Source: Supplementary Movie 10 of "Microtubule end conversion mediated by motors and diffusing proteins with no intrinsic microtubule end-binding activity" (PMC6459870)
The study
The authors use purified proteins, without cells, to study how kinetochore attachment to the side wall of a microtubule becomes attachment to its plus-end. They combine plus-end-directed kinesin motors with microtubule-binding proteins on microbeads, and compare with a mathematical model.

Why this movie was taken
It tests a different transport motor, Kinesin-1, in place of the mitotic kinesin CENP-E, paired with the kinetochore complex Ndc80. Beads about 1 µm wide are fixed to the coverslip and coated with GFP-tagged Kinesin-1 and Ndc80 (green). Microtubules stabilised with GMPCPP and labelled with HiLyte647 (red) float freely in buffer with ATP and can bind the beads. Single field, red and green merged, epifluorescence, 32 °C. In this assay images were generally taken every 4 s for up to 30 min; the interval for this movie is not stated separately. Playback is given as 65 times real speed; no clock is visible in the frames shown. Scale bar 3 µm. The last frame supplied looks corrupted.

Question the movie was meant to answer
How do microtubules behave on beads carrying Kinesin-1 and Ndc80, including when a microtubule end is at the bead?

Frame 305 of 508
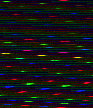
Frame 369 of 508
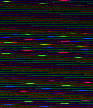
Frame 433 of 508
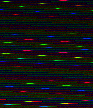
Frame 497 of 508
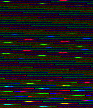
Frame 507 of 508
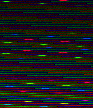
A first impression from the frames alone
One microtubule end is held unusually long on two different beads, suggesting that the end itself affects retention. Notes from the realigned view follow this polymer's trailing end at the lone bead's rim for about 12 frames, then at a pair bead's rim for about 21. Polymers recaught in the first field were held briefly both times: about 3 then 2 frames (112-114, 121-122), and about 2 then 4 (146-147, 151-154). Hold time therefore seems to group by microtubule rather than by bead. The lone bead itself lost other ends after about five to seven frames. A blunt, tapered or damaged end, or a different protofilament arrangement, could change how many Ndc80 or Kinesin-1 molecules reach the tip lattice. That cause is a guess. Three pairs are few, and the long pair comes from a different field.

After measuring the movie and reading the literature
Same microtubule held twice; cause not shown
One microtubule was held by its trailing end at two beads in turn, for about 12 and 21 frames; this is longer than 7 of 8 other scored holds here but within the range the paper plots, and one such microtubule cannot show that its end is special.

In this assay, plus-end motors on a fixed bead push a microtubule along until its trailing plus-end reaches the bead. Ndc80 may then keep that end. With Kinesin-1 most ends are lost soon. The first reader saw one end kept at two beads in turn and suggested that the end itself was responsible. The tests that this needs, many single-bead repeat visits and imaging of end structure, cannot be run here: only 4 polymers visited two beads, and 1 of 4 was held for long at both.

The observation is right. Once realigned, the scrambled frames show a 7 um microtubule gliding over one bead, held by its trailing end for about 12 frames (383-394), bridging to the next bead in 395, and held there for 21 frames (400-420). Length agrees before and after, so it is very probably one polymer.

One premise is wrong. This is not a second field but the earlier half of the same recording: beads coincide after a fixed shift and frames 480-508 duplicate frames 1-29. The same two beads later lost other ends after about 2 frames each. That weakens a fixed bead effect, but adds a time confound (rho -0.54, p=0.10).

The interpretation is not supported. The holds, about 48 and 84 s at 4 s per frame, sit within the published Kinesin-1+Ndc80 survival curve, which reaches about 16 min. Three of 15 pairings group as well (p=0.2); a fourth polymer gives p=0.09-0.14. Geometry interferes: the first hold ends as the next bead catches the leading end, and in 6-10 of 21 frames of the second there is raised red on a third bead. The authors excluded microtubules touching several beads.

Some measurements go the other way. Within this movie these holds beat 7 of 8 others scored; the exception, about 42 frames on another polymer, is dim. The correlation within polymers (ICC 0.86) is reached in 3.7% of simulations under an exponential null fitted to the six holds. The frame interval is also not certain. An end effect is therefore not excluded.

Sampled frames of four other movies gave no usable test. In what I read, the paper plots variable hold times but no repeat visits. Kinesin-1 acting on frayed ends is known; nothing here images ends.

I judge ordinary scatter most likely (about 75%). End memory is untested, at about 7%.

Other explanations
1. Intrinsic end structure (taper, protofilaments, damage) sets hold time; about 10%. For: both holds of this end exceed all four holds in the two short pairs; ICC 0.86. Against: 1 polymer only, p=0.09-0.2 by permutation, no structural data.

2. Multi-bead geometry changes the holds; about 40% that it contributes (not exclusive of the main answer). For: the first hold ends as the leading end meets the next bead (395), so 12 frames may be cut short. During the second hold red on the right pair bead exceeds 5 SD in 6 of 21 frames and 3 SD in 10 of 21, as the shaft lies over it. The Methods exclude microtubules touching several beads. Against: in 11 of 21 frames there is no raised red there, and overlap cannot be told from contact.

3. Chamber age; about 10% that it contributes. For: once reordered, the long pair precedes the short pairs (Spearman rho -0.54, p=0.10, 10 eye-scored holds). Against: not significant; bead GFP is flat.

4. A fixed difference in bead coating as sole cause; about 5%. Against: the SAME two beads later released other ends after about 2 frames each (121-122, 146-147).

5. Different polymer at the second bead; about 3%. Against: matching length and the bridging frame 395. Gaps between frames leave it formally open.

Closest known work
Nearest, opened: PMC6459870, the source. Same assay and, in this movie, the same experiment; plots variable Kinesin-1+Ndc80 hold times per microtubule. It does not, in the passages read, compare repeat holds of one end.
PMC5175155 (opened, selected passages): surface kinesin-1 can split microtubules, starting at frayed leading ends; GMPCPP did not affect this. Same: end condition matters to kinesin engagement. Differs: no Ndc80, no bead holding, leading rather than trailing end.
PMC13144512 and PMC12407084 (search abstracts only): Ndc80/Ska at ends, Ndc80 as a sliding clutch; neither abstract mentions memory of hold time.
Left as new: one descriptive example of a repeat hold, without a demonstrated cause.

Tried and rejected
The different-field explanation was rejected: same beads, shifted crop, duplicated frames. Drift, repeated consecutive frames and loss of bead GFP were rejected. A 1 s interval was rejected because the fastest glide would be about 120 um/min; 2 s cannot be excluded. Automated bead-core thresholding fails as a timer: it misses the visible lone-bead hold before 392 and breaks the 42-frame hold into pieces, so hold lengths rest on line fits, ring profiles and eye. Slow gliding does not obviously explain the long pair: this polymer moved about 2 um per frame before the first hold.

